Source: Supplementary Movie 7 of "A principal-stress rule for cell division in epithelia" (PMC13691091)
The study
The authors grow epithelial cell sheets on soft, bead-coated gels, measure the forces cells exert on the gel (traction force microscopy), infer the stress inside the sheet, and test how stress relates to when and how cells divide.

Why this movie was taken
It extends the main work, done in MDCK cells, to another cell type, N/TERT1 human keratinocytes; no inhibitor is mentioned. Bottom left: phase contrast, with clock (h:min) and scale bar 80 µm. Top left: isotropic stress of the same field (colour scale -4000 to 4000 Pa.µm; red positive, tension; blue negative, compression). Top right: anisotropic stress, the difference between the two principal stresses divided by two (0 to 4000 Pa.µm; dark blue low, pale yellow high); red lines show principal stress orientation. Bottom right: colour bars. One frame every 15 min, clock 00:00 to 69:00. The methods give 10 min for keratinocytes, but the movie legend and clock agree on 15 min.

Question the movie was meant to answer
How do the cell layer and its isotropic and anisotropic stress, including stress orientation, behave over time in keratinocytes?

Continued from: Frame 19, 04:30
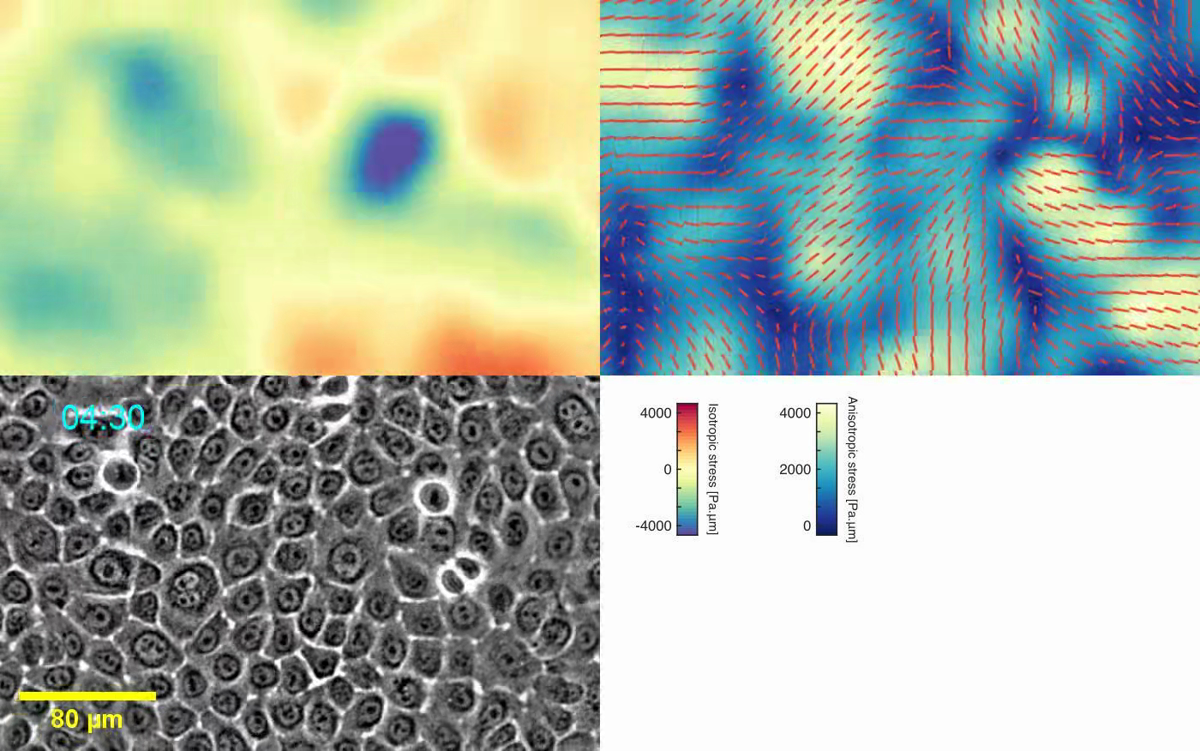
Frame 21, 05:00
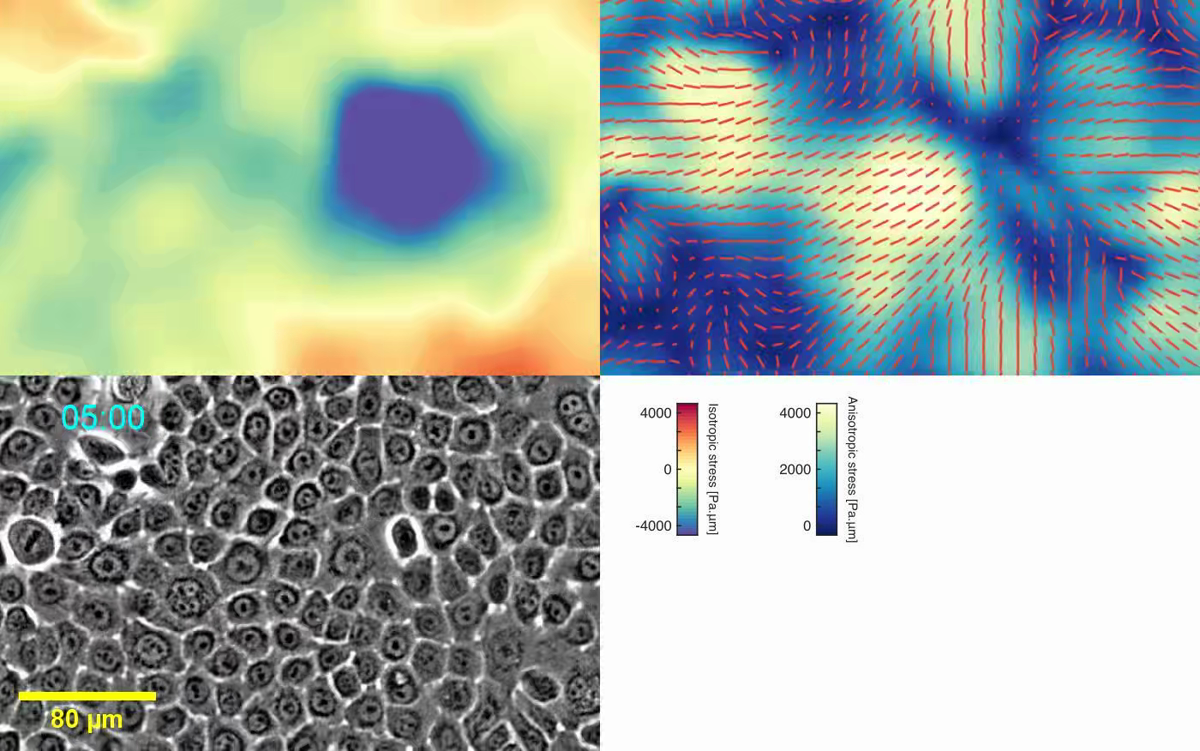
The keratinocytes have turned the small squeeze into a lasting, multicellular one. Compression beyond -4000 Pa.µm widens from about 40 to 90 µm in two successive steps, making my worry about one-frame noise unlikely. Stress axes become roughly radial around it, with strong anisotropy on one flank and a low-anisotropy pocket inside. If the lines mark the greater stress, neighbours are squeezed more around the patch than toward it. This fits cells crawling inward better than one rounded cell pushing outward, although convergence is not resolved.

The remaining round cell there splits by 04:45, and its small daughters remain inside the patch. By 05:00 another cell contracts into a bright oval near the centre, so compression preceded this change; it may be dividing or detaching.

Elsewhere, the cell rounded beside older compression has probably divided, yet compression there eases. At the margin, a large cell rounds with a bar suggesting a metaphase plate, so at least some large cells still cycle.

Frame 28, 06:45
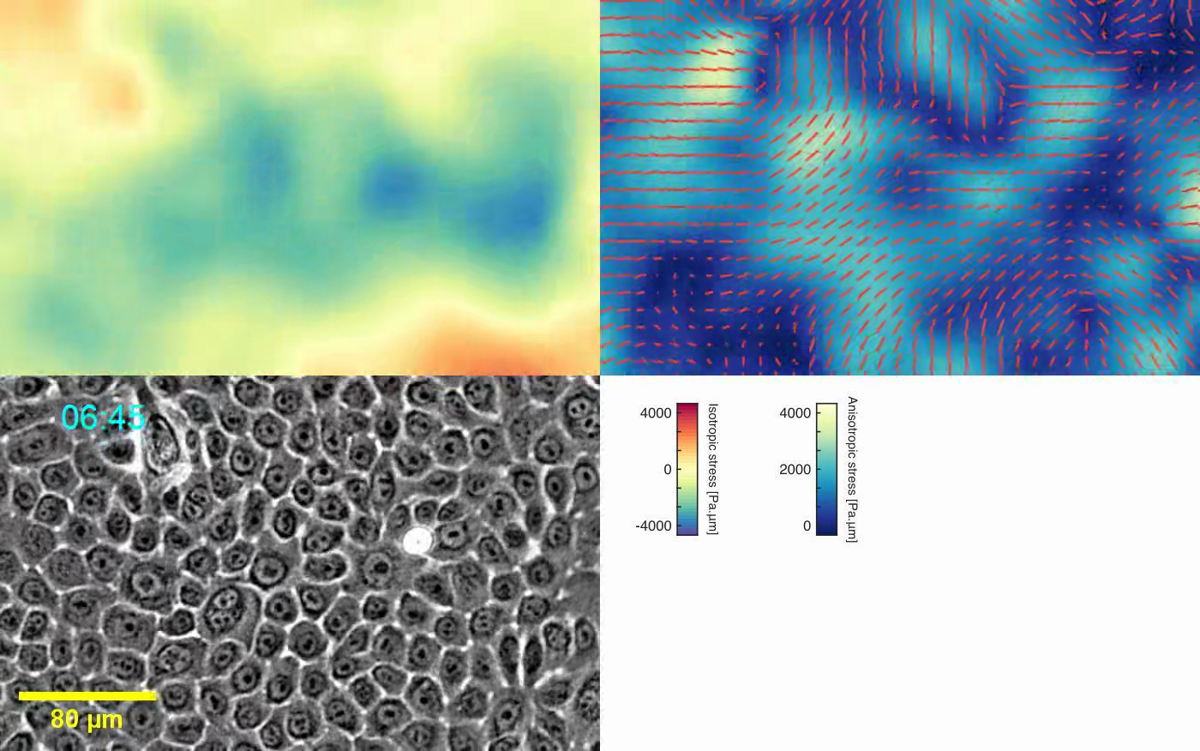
The keratinocytes spread the large squeeze once more, then gradually dissipate it. The zone beyond -4000 Pa.µm reaches about 100 µm across at 05:15, shrinks to a core of about 50 µm by 06:00, then becomes two foci near -3500. Directional load also falls, from peaks near 4000 to mostly 1000-2500, and the radial stress pattern breaks up, while the corner tension persists. Inward crawling or contraction has probably subsided.

The bright oval cell, close to the centre of the patch, contracts to a phase-bright sphere without visibly splitting or respreading, so loss of grip on the gel now looks likelier than division. Crowding makes live cells extrude in other epithelia (PMC12571905), and here compression came first and eased after the cell rounded, but one cell's contraction cannot explain such a broad release.

Divisions still differ in mechanical context. The large margin cell rounds within a transient compressive focus and has probably divided. Later, one cell divides where the shifting compression deepens, whereas a larger one splits between compression and corner tension, in near-neutral stress.

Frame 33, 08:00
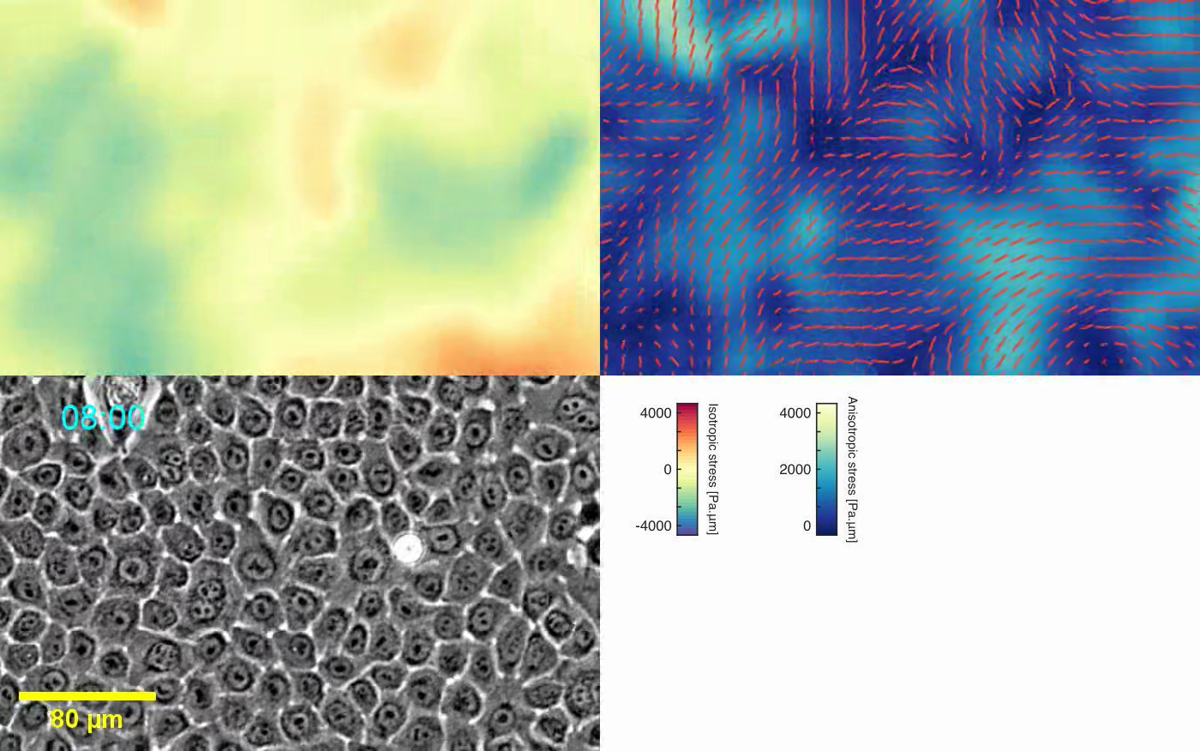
The keratinocytes finish releasing the large squeeze, then rebuild a milder one in new places. The compressive foci fade from about -3000 Pa.µm between 07:00 and 07:30. By 08:00 compression near -2000 lies mainly in a band beneath the side the cells are drifting toward and in a separate patch nearer the far margin, with a mildly tensile strip between. Central large-nucleus cells move roughly 8-16 µm, so this slow drift may load cells ahead and unload those behind. Corner tension persists, weaker.

Directional load stays mostly at 1000-2000, with one local exception. The large, bright-rimmed cell crawls or is pulled about 35-40 µm out of the sheet's visible part, trailing tapered processes. By 07:30 a peak near 3500 forms around it, and the stress axis, earlier crosswise, turns roughly along its path, so it and its neighbours probably pull on each other along that line.

The bright sphere neither splits nor respreads, so it probably has little contact with the gel; whether it is alive cannot be told.

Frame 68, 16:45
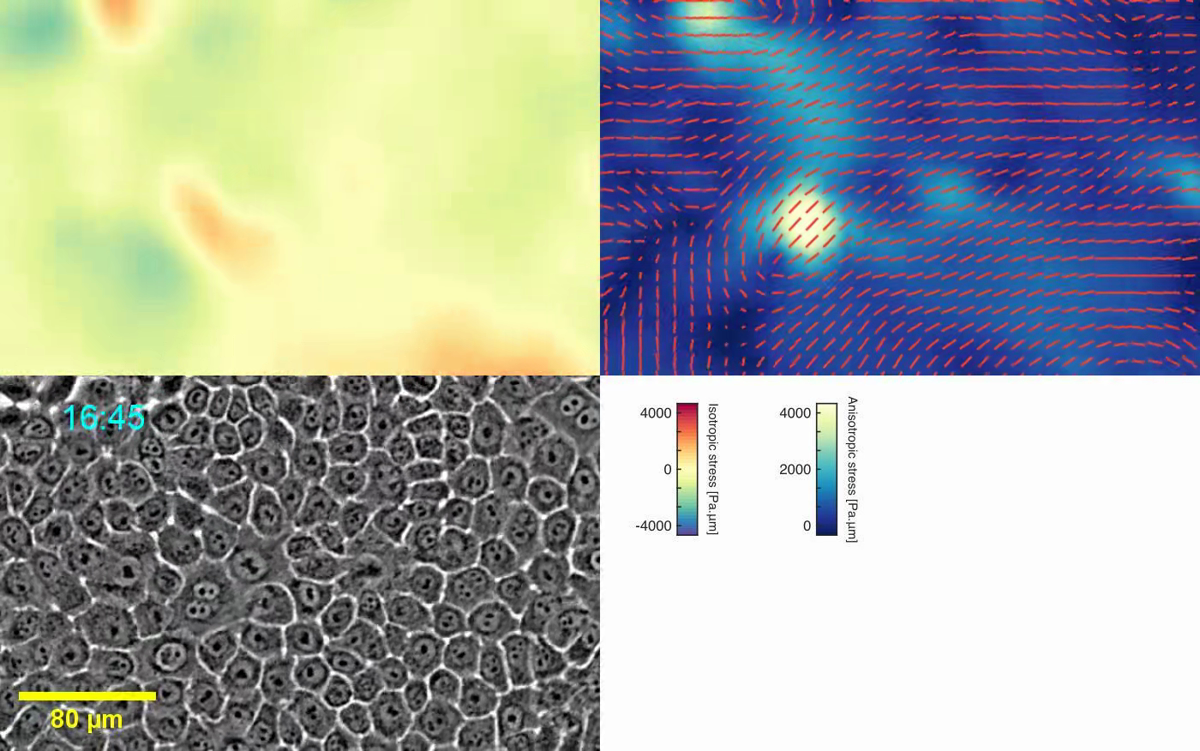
The keratinocyte layer settles into a quieter mechanical state, with one persistent exception. Most large compressive patches fade by 12:30, anisotropy falls below about 1500 Pa.µm over much of the field, and stress axes become more uniform, so weak load can stay coordinated over many cells. Median local cell displacement drops from a few micrometres per 15 minutes to under 1 µm, probably because packing and junctions tighten.

The exception builds slowly beside or under a large, flat cell with several round nuclear bodies. Anisotropy there climbs from about 2000 to beyond 4000 by 13:15 and stays there, with central tension near 2500 and compression beyond both ends of the stress axis. Cells gripping the gel at two ends and pulling inward would give this dipole; a fixed gel defect could too.

The bright sphere is most likely a living cell rejoining the sheet. From 09:30 it settles over or into a neighbour whose rim curves round it. By 11:00 a nucleus shows within its bright halo, and by 15:30 it lies flat beside that neighbour, with ordinary nucleoli. Reattachment would look like this; so would entosis with escape, seen in some cultured epithelial cells (PMC5624876).

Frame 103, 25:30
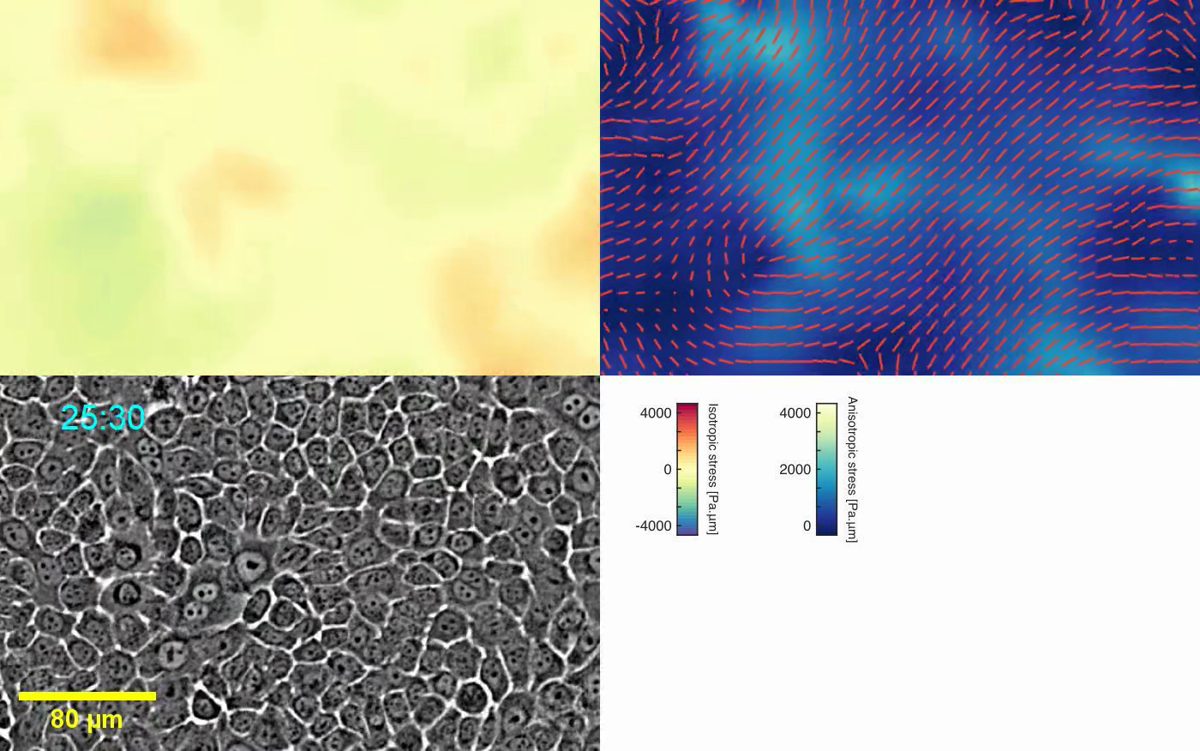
The keratinocytes relax their last strong stress focus while proliferation continues. Anisotropy at the large cell with several nuclear bodies falls from above 4000 Pa.µm to about 2500 by 19:45, then blends into the surroundings by 21:00. The cell stays in place, so my fixed gel defect alternative now looks unlikely; reduced contractility or weaker adhesion, in it or its neighbours, would fit.

Many cells round up and several clearly divide, including at 17:15-17:30 the neighbour that had wrapped round the former sphere, and the layer becomes more tightly packed without restoring the early large stress fluctuations. One very large cell rounds by 22:15 and splits by 22:45 into two large-nucleus daughters. Compression there deepens from about -1100 at 20:30 to -2000 at 22:00, before any rounding, reaches -2600 at 22:30, and eases to about -1200 by 24:45. Rounding may press on neighbours, but crowding was already building, and other cells round in near-neutral stress.

Anisotropy stays mostly below 2000, yet by 25:30 the axes have turned obliquely across much of the field. Weak load therefore remains coordinated but not fixed in direction.

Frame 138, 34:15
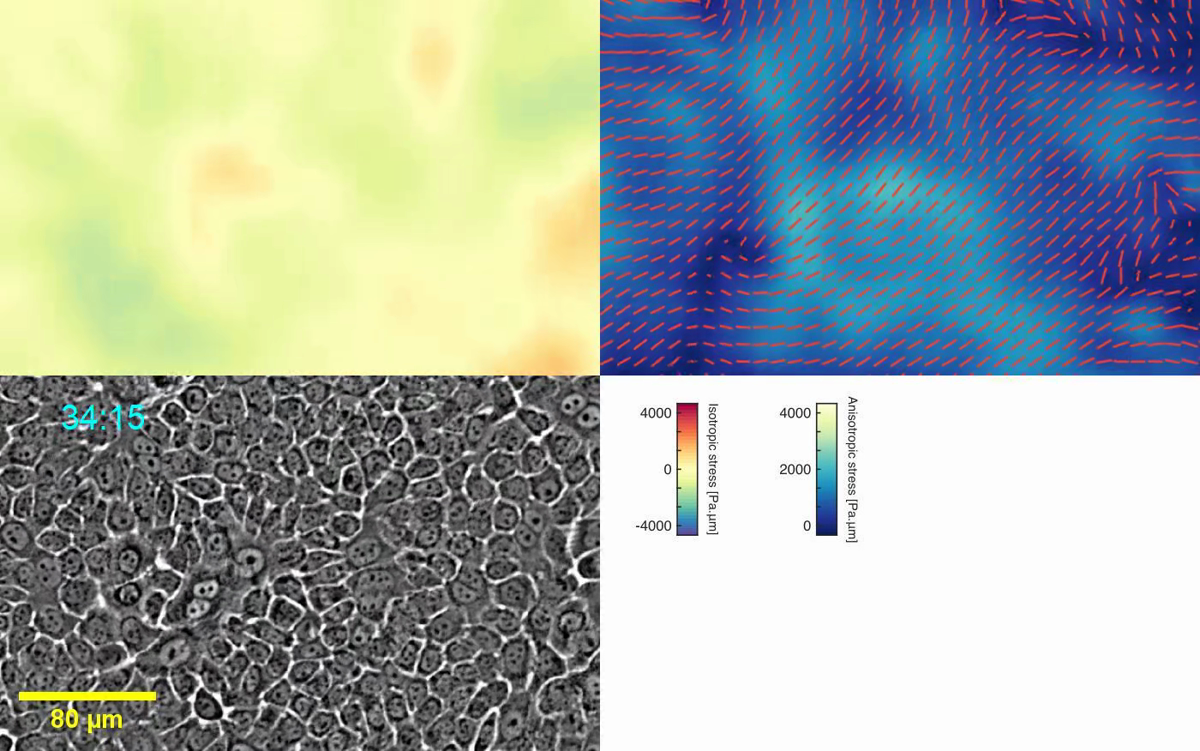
The keratinocyte layer now holds its architecture and much of its stress pattern for hours. The large-nucleus cells move only a few micrometres in almost nine hours, and mild tension near 1000 Pa.µm stays over them, so these cells or their immediate neighbours probably pull steadily through stable contacts. Around them, directional load spreads into a broad domain near 1500-2000. Its axes tilt around 31:00, then return oblique. Weak load thus becomes more coordinated without strong isotropic stress.

Local turnover still disturbs this steadier background. A cell rounds and splits by 30:45, another by 31:30, and a third, wedged between large-nucleus cells, by about 32:30. Along the same side of the layer, compression over many cells jumps from a mean near -650 to -1800 between 31:00 and 31:30, then decays over about three hours. Its breadth and location are too great for one division, so a shared change in contractility is likelier, though inference error is possible. Smaller foci reach about -1900 at 28:30 and -2600 at 32:45 near rounded cells. Other round cells lie in near-neutral or mildly tensile stress, so rounding alone does not predict compression.

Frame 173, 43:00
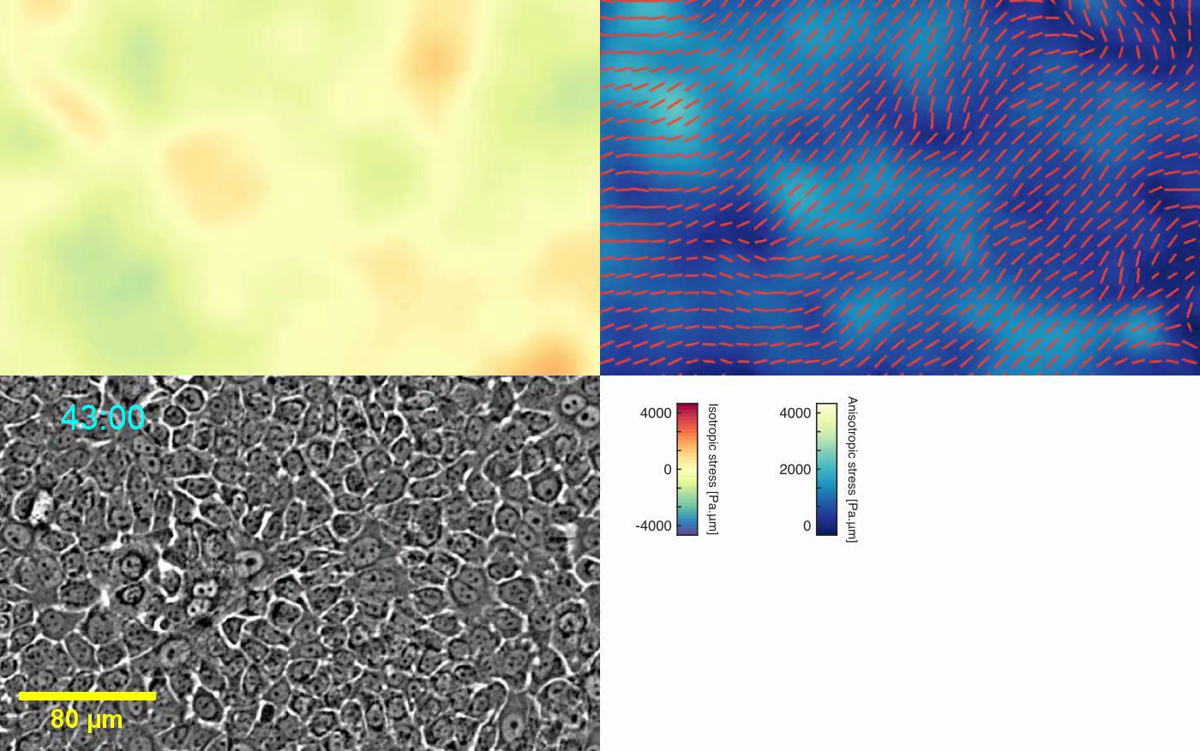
The keratinocyte layer keeps its architecture but moves its directional load around within it. Tension near 1000 Pa.µm remains over the almost stationary large-nucleus cells, apart from a dip near 41:15. The broad anisotropic domain breaks into smaller patches, yet its oblique axes largely remain: stress direction outlasts stress strength here, so stable contacts probably preserve it while contractility varies locally.

One cell rounds from 37:30, shows a probable metaphase plate at 38:00 and splits by 38:30; both daughters then flatten. Mild local tension rises from about 120 to 400 as it rounds and turns slightly compressive at the split. Nearby anisotropy climbs from about 1700 to 2600 at 38:45 and returns within two hours, so here mitosis and a local load pulse go together. Which drives which is open.

A second cell fares differently. Compression over it jumps from about -1100 to -2500 at 41:15, with a wider compressed patch on that side, and is back near -1100 by 41:45. At 41:30 the cell turns into a bright, irregular body, suggesting death. Either collapse disturbed its neighbours or the squeeze hastened it; a single-frame pulse could also be inference error.

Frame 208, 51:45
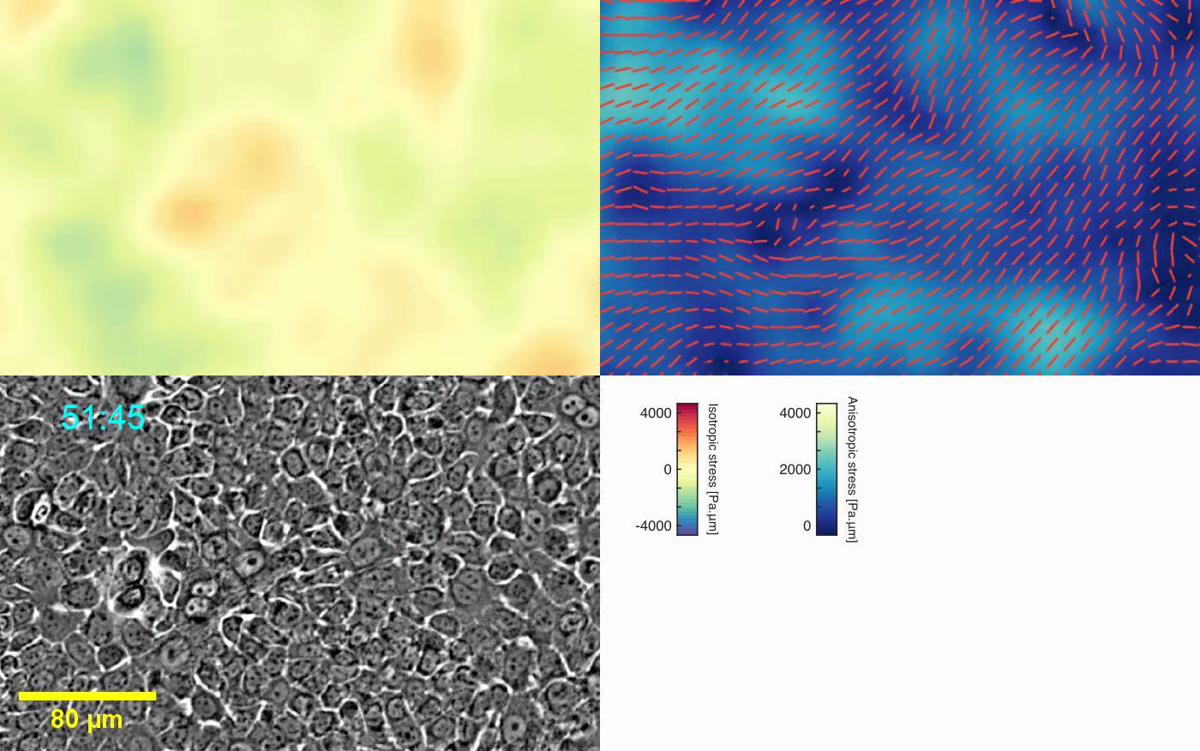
The keratinocytes strengthen a long-lived pull in one small cluster without rearranging the sheet. The central tension weakens to about 500 Pa.µm by 47:30, then grows into two foci of about 1000-1200, the stronger beside the large-nucleus cells. Those cells barely move, but the nearby compact group, made of the two daughters of the very large cell that divided at 22:45, keeps tightening and gains a brighter rim. Local contraction is therefore the likely source, though stronger pulling by neighbours would look similar.

Anisotropy changes the opposite way: the earlier peak beside this cluster fades almost to zero by 50:15-51:45. The cells there are now pulled nearly equally in all directions, so low directional load does not mean low stress. Elsewhere directional load builds to about 2000-2400 in separate domains whose oblique axes barely turn, while compression near -1700 strengthens several cell diameters away, perhaps balancing the pull.

The bright irregular cell stays in place for hours and shrinks to a small bright-rimmed body, consistent with death and retained debris.

